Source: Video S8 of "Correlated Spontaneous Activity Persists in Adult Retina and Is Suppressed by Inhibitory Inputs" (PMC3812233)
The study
The authors combine patch-clamp recording and calcium imaging in wholemount retinas of wild-type C57BL/6J mice. They ask what happens to the circuitry behind developmental retinal waves in adulthood, and how inhibition, gap junctions, sodium channels and glutamate uptake affect spontaneous activity.

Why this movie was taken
It belongs to a drug series on cell-to-cell mechanisms. The gap junction blocker meclofenamic acid (MFA; 200 µM in the text) was applied before SST, a mix of strychnine, SR-95531 and TPMPA that blocks glycine, GABA-A and GABA-C receptors. Ganglion cell layer cells were loaded with the calcium dye Oregon Green BAPTA-1 AM. Single panel, 20×, pseudocolour ΔF/F per pixel relative to the initial frame; blue appears to be low and red high. Methods give 12 ΔF/F frames per second. No clock or scale bar is visible in the frames supplied; the animal's age and whether SST is present throughout the clip are not stated.

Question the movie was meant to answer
What does calcium activity across the retina look like when gap junctions are blocked before inhibition is blocked?

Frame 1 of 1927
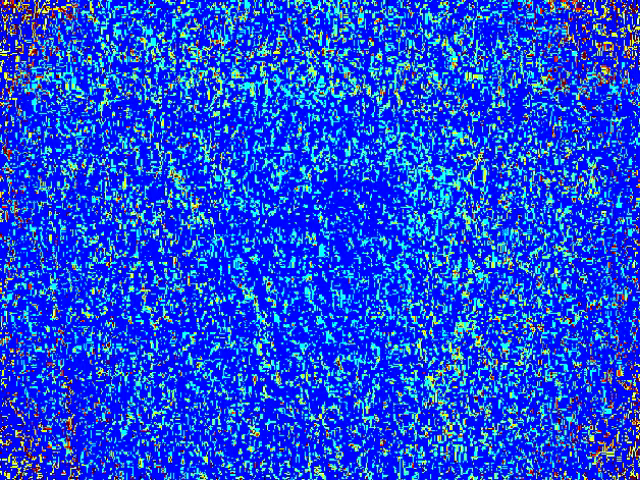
The tissue is the ganglion cell layer of an adult mouse retina, where ganglion cells sit among displaced amacrine cells, including the starburst cells that drive cholinergic waves in early development. Bipolar cells excite this layer with glutamate, and amacrine cells restrain both bipolar terminals and ganglion cells through GABA and glycine. Gap junctions add a direct electrical route, coupling AII amacrine cells to each other and to ON cone bipolar cells, and many ganglion cells to amacrine neighbours. When these cells depolarise, calcium enters through voltage-gated channels and OGB-1 brightens, so the dye reports activity indirectly and more slowly than spikes.

Developmental waves normally disappear around eye opening. The experiment asks whether removing inhibition with SST can still release coordinated activity in the adult when MFA has already closed the electrical route, leaving chemical transmission, glutamate included, to recruit neighbours.

No coordinated calcium rise is evident yet: the signal is scattered grain, with no active patch, wavefront or clearly resolved cell bodies. The grain is not zero, so this frame cannot itself be the ΔF/F reference, and nearly half of it sits at one lowest value, so falls below the reference are probably not displayed. The quiet therefore cannot show that the cells are silent. The higher values in the corners are probably noise amplified where baseline fluorescence is low, not more active neurons.

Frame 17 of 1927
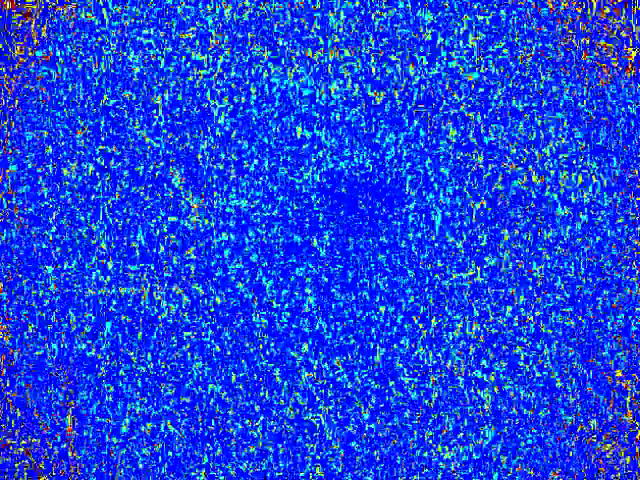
The ganglion cell layer shows no coordinated calcium event over these 16 frames, about 1.3 s if each movie frame is one ΔF/F frame. A population recruited by synaptic glutamate should brighten together as cell-sized spots or a spreading patch, and OGB-1 signals usually take a second or more to decay, so a burst of that kind would probably have persisted across several frames. Here the grain reshuffles and weakens overall by about a quarter, with no group of neighbours rising and staying up. A fall this broad, with no front, is more likely dye bleaching as illumination begins than the tail of a calcium event.

The retina is therefore either between events or not generating them at this point. Single spikes or small inputs in individual cells could still be hidden in this noise, so the neurons need not be silent. The corners stay noisy while a small central area stays quieter, which fits the earlier reading that uneven baseline fluorescence, rather than neuronal activity, sets this pattern. So brief a stretch says nothing yet about whether MFA prevents waves.

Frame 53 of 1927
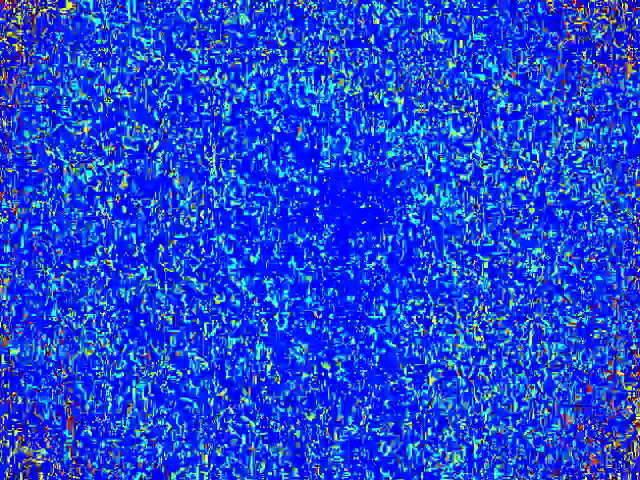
The ganglion cell layer still shows no coordinated calcium rise over these 36 frames, about 3 s if each movie frame is one ΔF/F frame. A few compact brighter specks appear partway through but are gone half a second later, without neighbours joining in. That is no more than the background flicker and shorter than most OGB-1 transients from a burst of spikes, so I would not call them active cells.

Under this drug sequence, bipolar cell glutamate release could still excite ganglion cells with their electrical coupling reduced, but nothing here shows it recruiting a population. The silence is weak evidence so far: developmental retinal waves recur at intervals of tens of seconds to minutes, and only about 4.4 s have passed. An inter-event pause and a true block by MFA would look the same at this point.

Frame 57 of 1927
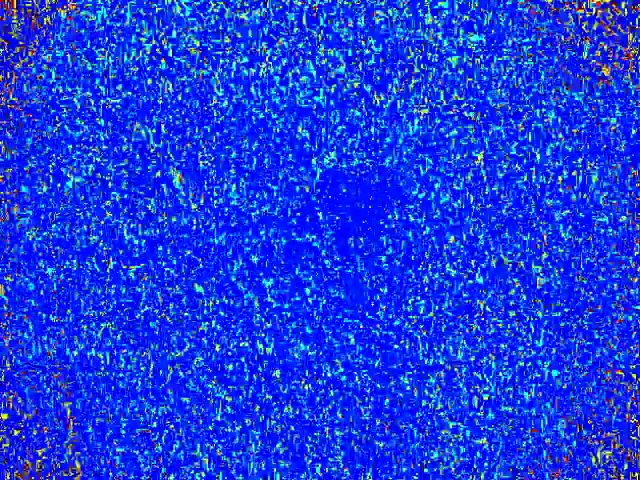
The ganglion cell layer remains without a coordinated calcium rise over these four frames, about a third of a second if each movie frame is one ΔF/F frame. The overall grain is slightly weaker rather than stronger, and no group of neighbouring cells brightens together, so there is no sign of glutamate release recruiting a local population.

A couple of short, thin streaks stand out faintly to one side of the quiet central area. They are narrower than cell bodies, and the clearer one is already raised from the first seconds in the same position, so it is more likely a fixed structure than chance noise. An axon bundle or vessel edge, dim enough for ΔF/F to amplify its noise or shifted slightly against the reference image, would look like this. I would not read it as calcium entry.

An interval this short is also too brief to catch the slow rise and decay of most OGB-1 transients, so it adds almost nothing on whether blocking gap junctions prevents waves.

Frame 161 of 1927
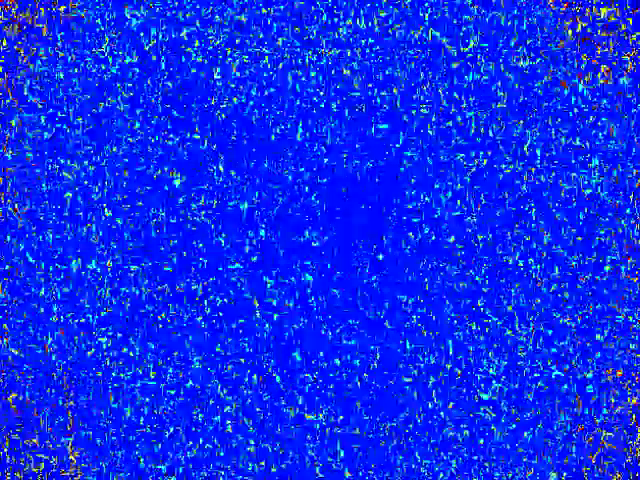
The ganglion cell layer still produces no wave or local burst over these 104 frames, about 8.7 s if each movie frame is one ΔF/F frame. A population burst usually leaves OGB-1 bright for a second or more, and no group of neighbours rises and stays up here. Weak single-cell responses could still be hidden in the noise.

The flicker varies from moment to moment, but beneath that the signal falls progressively across the tissue, both around the quiet centre and on the flanks. Dye bleaching is the likeliest cause, because the fall is shared and smooth; a small shared fall in resting calcium would look the same. I would not call it the cells quietening.

A small bright speck now sits close to one of the earlier thin streaks, in keeping with a fixed structure there, but it does not show calcium entry.

About 13 s have now passed, still short enough to fit within a normal gap between waves, so a block by MFA remains unproven.

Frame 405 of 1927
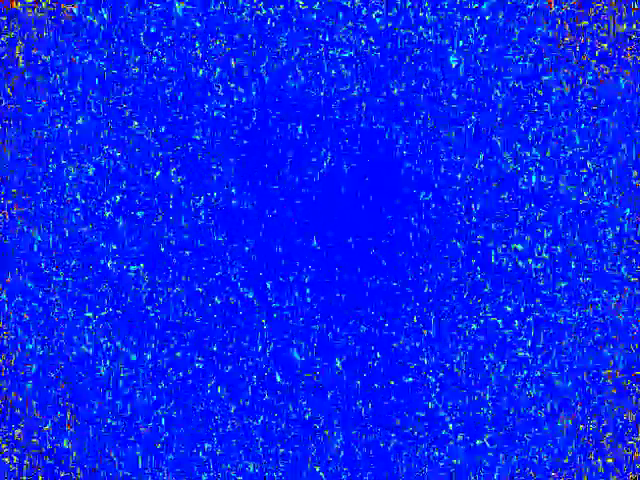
The ganglion cell layer still shows no coordinated calcium rise over these 244 frames, about 20 s if each movie frame is one ΔF/F frame. No patch of neighbouring cells brightens and no front advances. One compact spot stands out at the end away from the quiet centre, but it is within the range of the noise and nothing around it joins in, so I would not call it an active cell.

The background flicker rises and falls over a slow decline, and the quiet centre is wider. The decline is already slowing, as expected from dye bleaching, which is its simplest cause; a small fall in resting calcium could look the same.

The thin streak beside the quiet centre is faint in any one frame but stays in the same position throughout, which fits a fixed axon bundle or vessel edge rather than an active process.

After about 34 s, the silence fits reduced recruitment once MFA closes the electrical route, but also an ordinary pause, or inhibition still in place if SST has not yet acted.

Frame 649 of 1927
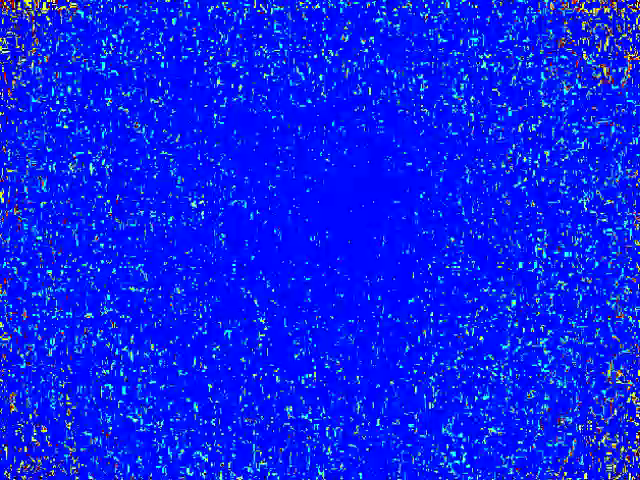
The ganglion cell layer still shows no wave or local burst over these 244 frames, about 20 s if each movie frame is one ΔF/F frame. No neighbouring cells brighten together and no front advances; an event lasting a second or two would have spanned several of the moments compared, which are a third of a second apart. The earlier compact spot is no longer distinguishable.

One small spot near the tissue edge reappears in the same place again and again. It flickers without the slow decay of an OGB-1 transient, and it lies where baseline fluorescence is probably low, so amplified noise is likelier than a cell with fluctuating calcium. It recruits no neighbours.

The flicker looks dense again at the end, but only for a moment: the video redraws its image about every 2 s and the grain then looks sharper. Beneath this the slow decline continues, still best explained by bleaching.

At about 54 s, the continued quiet modestly favours poor recruitment with gap junctions blocked. A long inter-wave pause, or inhibition not yet blocked by SST, remains possible.

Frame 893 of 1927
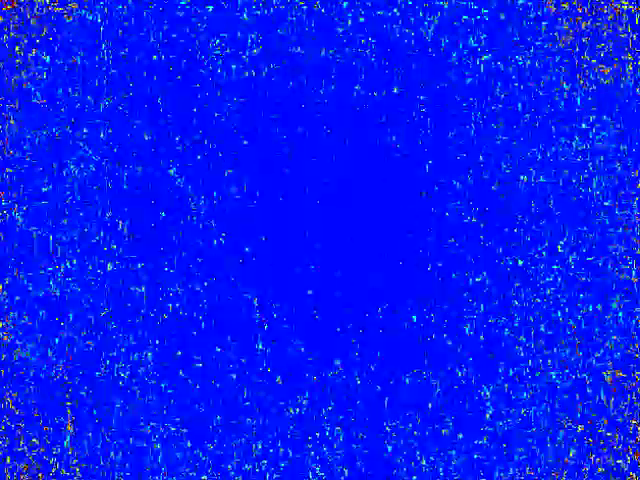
The ganglion cell layer stays without a wave or local burst over these 244 frames, about 20 s if each movie frame is one ΔF/F frame. No group of neighbouring cells brightens and no front advances, with the tissue followed every third of a second. A few compact spots of possible cell size appear outside the quiet centre, none lasting more than about a second. One could be a single cell's brief calcium rise, but none stands clearly above the noise and nothing around them follows.

The small spot near the edge keeps reappearing, as does a short streak near the opposite edge. Fixed positions suggest dim structures amplified by ΔF/F, rather than repeated firing.

The flicker thins again and the quiet centre widens, continuing the slow decline; bleaching remains likelier than falling resting calcium.

By about 74 s, poor recruitment under MFA is somewhat better supported. A companion adult retina given TTX, where waves are said to be unusually infrequent, still produced waves about 50 and 35 s apart at the same frame rate, so a pause this long would be unusual. Incomplete block of inhibition could still explain the quiet.

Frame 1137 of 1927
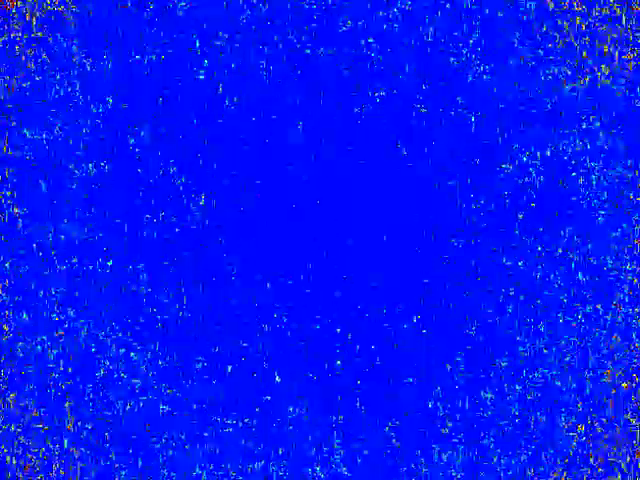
The ganglion cell layer still shows no wave or local burst over these 244 frames, about 20 s if each movie frame is one ΔF/F frame. No group of neighbouring cells brightens and stays up, and no front advances, with the tissue followed every third of a second.

Partway through, the flicker strengthens across the outer tissue on both sides at once and then softens. Cells recruited by glutamate should instead brighten as cell-sized spots or a spreading patch, so shared calcium entry is unlikely. Momentary sharpening every 2 s comes from the video encoding, while the swing lasting several seconds is more likely a small drift in brightness or focus. Neither accounts for the slow decline, which continues beneath them and still points to bleaching.

The small spot near the edge persists in place, still favouring a dim fixed structure over a repeatedly firing cell.

By about 95 s, failed recruitment under MFA gains a little support, although incomplete block of inhibition, or less likely a long pause, remains possible.

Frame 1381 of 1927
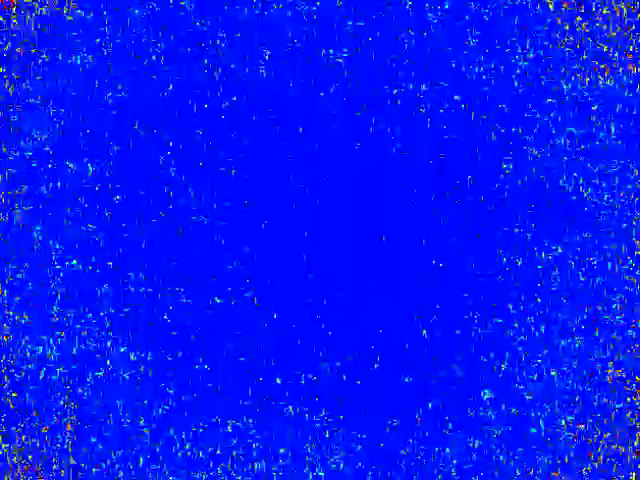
The ganglion cell layer still shows no wave or local burst over these 244 frames, about 20 s if each movie frame is one ΔF/F frame. Midway, the grain thickens on both flanks for several seconds and then thins, while the centre stays quiet. A wave should advance through neighbouring cells from one side, but both flanks change together, so this shared swing is more likely a slight brightness or focus drift than recruitment, though a weak diffuse calcium rise cannot be excluded.

The lasting streak near the edge sits on the straight border of a noisy patch, so I was probably wrong to favour a dim tissue structure; it may be a video artefact.

By about 115 s, failed recruitment under MFA is slightly better supported, but gap-junction block is not the only possible cause. MFA also modulates Kv7 potassium channels, and in degenerate retinas it raised the stimulation threshold of channelrhodopsin-expressing ganglion cells in a dose-dependent way (PMC4548307). Lower excitability could therefore contribute, as could incomplete SST action.

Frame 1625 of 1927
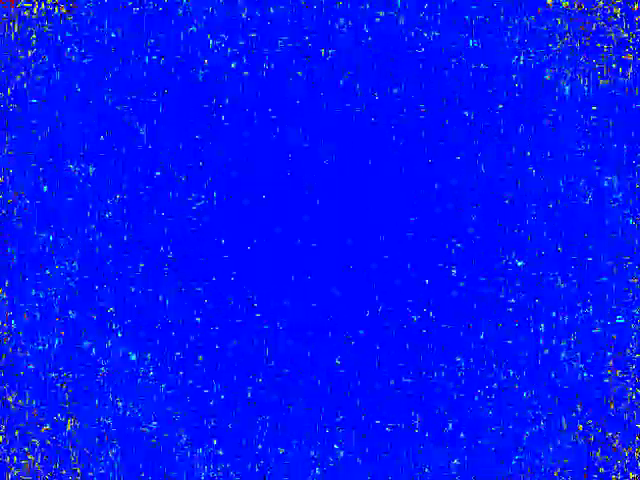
The ganglion cell layer still shows no wave or local burst over these 244 frames, about 20 s if each movie frame is one ΔF/F frame. No group of neighbouring cells brightens and no front advances. About a third of the way through, one compact spot at the extreme tissue edge reaches high values, then is gone within about half a second. That is too brief for most OGB-1 responses to a burst of spikes, it lies in a noisy zone and it recruits no neighbours, so it is probably noise.

The grain thickens and thins on both flanks twice. The two sides change together with no travelling front, which further favours brightness or focus fluctuation over a slow wave.

By about 135 s the quiet has outlasted many reported gaps between developmental waves, and by more than twofold the roughly 35 to 50 s gaps between adult waves in a companion TTX-treated retina, so an ordinary pause is unlikely, though not excluded. Failed recruitment under MFA fits better, but without a recording of this retina before MFA, gap-junction block cannot be separated from reduced excitability or incomplete SST action.

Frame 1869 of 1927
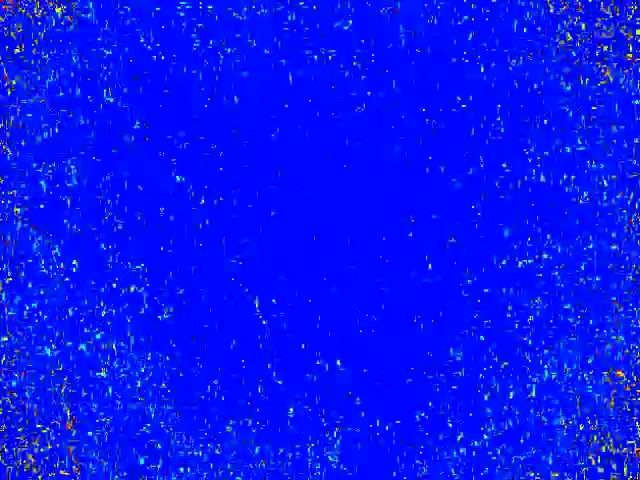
The ganglion cell layer still shows no wave or local burst over these 244 frames, about 20 s if each movie frame is one ΔF/F frame. No cluster of neighbouring cells brightens and no front advances. The flicker thickens on both flanks, thins, and partly returns, repeating the shared swing I attributed to brightness or focus drift.

At the end, a fine broken line of specks crosses the tissue just outside the quiet centre. It is too narrow for a row of recruited somata, and it lies along a faint linear feature that keeps the same position over many seconds. It is therefore more likely an axon bundle or vessel edge, dim or slightly shifted against the reference image, than calcium entry along a process.

By about 156 s, with only about 5 s left, the adult retina has shown no detectable coordinated activity. Glutamate release may persist, but it recruits no visible population here. That fits a need for electrical coupling, yet MFA's other channel effects or incomplete SST action could produce the same quiet.

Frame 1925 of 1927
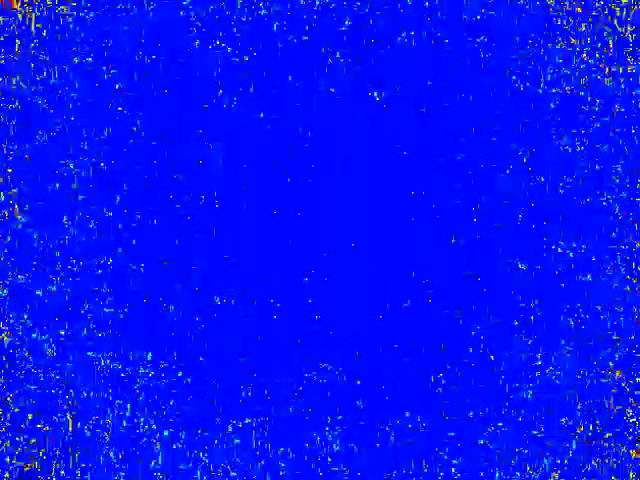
The ganglion cell layer ends the recording without a wave or local burst over these last 56 frames, about 4.7 s if each movie frame is one ΔF/F frame. The moments compared here are under a second apart, so a population burst with OGB-1's usual decay should have been caught, and no group of neighbouring cells rises and stays up.

The broken line of specks beside the quiet centre fades from single frames within a second, but averaged over many seconds it keeps its place, so a fixed axon bundle or vessel edge remains likelier than chance alignment. The grain briefly sharpens across the whole field again, as expected from encoding rather than calcium entry.

Over about 160 s, then, this adult retina shows no detectable coordinated activity. Adult waves in a companion TTX-treated retina sweep even its quietest area and keep each place bright for about 4 s, so an event of that kind could not have been overlooked here. If SST was acting, glutamate release alone probably could not recruit a population once MFA had reduced coupling, perhaps in the AII–ON bipolar network. This clip alone cannot exclude MFA lowering excitability, SST being absent or incomplete, or isolated cells firing below the noise.

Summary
The adult ganglion cell layer stays without detectable coordinated activity for the whole recording, about 160 s at 12 frames per second. Bipolar cells normally excite these cells with glutamate, amacrine cells restrain both with GABA and glycine, and gap junctions couple AII amacrine and ON bipolar cells. If SST lifted the inhibition, excitation could spread, and recruited cells would load with calcium and brighten OGB-1 for a second or more.

At the start and near 5 s there is only fine, pixel-sized flicker. By about 54 s, 115 s and 160 s, no group of neighbouring cells has risen together and no front has advanced. A few compact spots came and went, mostly within a second, without recruiting neighbours or standing clearly above the noise.

The signal falls quickly over roughly the first 20 s and then slowly to the end, most visibly around the centre. Shared swings lasting several seconds ride on this fall, and the grain also sharpens every 2 s because of the video encoding.

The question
With gap junctions blocked first, calcium activity looks quiet: no waves, local bursts or synchronous cell-sized events. The movie answers this descriptive question clearly for coordinated activity. Frames 57, 649, 1381 and 1925 show the quiet, and the tissue was followed every third of a second between them. In a companion adult retina given TTX, waves return after about 50 and 35 s and keep each place bright for about 4 s; nothing like them occurs here. Cell-sized rises about a fifth as high as those waves on the display scale should have been seen in most cases. Weaker single-cell firing could be missed.

It answers the mechanism only partly. The quiet is what one would expect if spread needs electrical coupling. But the clip has no SST-only control on the same retina, no confirmation that SST is acting, and no test that the cells can still respond, so reduced excitability under MFA remains possible. MFA also modulates Kv7 channels and raised stimulation thresholds in channelrhodopsin-expressing ganglion cells of degenerate retinas (PMC4548307).

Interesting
1. The signal falls with the quiet centre enlarging between frames 1 and 1925. Bleaching is likeliest: baselines also fall in companion movies, including the TTX retina that still makes waves (moderate confidence). Falling resting calcium, perhaps from reduced tonic glutamate release, is possible. The display shows little or nothing below its floor, so very small rises in the centre could be hidden late on. A ratiometric dye, or the same illumination with calcium entry blocked, would separate them.

2. Thin lines beside the quiet centre keep their place in long averages. They are probably an axon bundle or vessel edge rather than active cells (moderate confidence). An unprocessed fluorescence image or a vessel stain would decide.

3. No clear single-cell transients appear, although adult ganglion cells commonly fire spontaneously. The dye may miss sparse spikes, or MFA may reduce excitability through other channels (moderate confidence that the clip cannot tell). Puffed glutamate or raised potassium would test responsiveness; connexin36-null retinas given SST would test one coupling pathway without MFA.

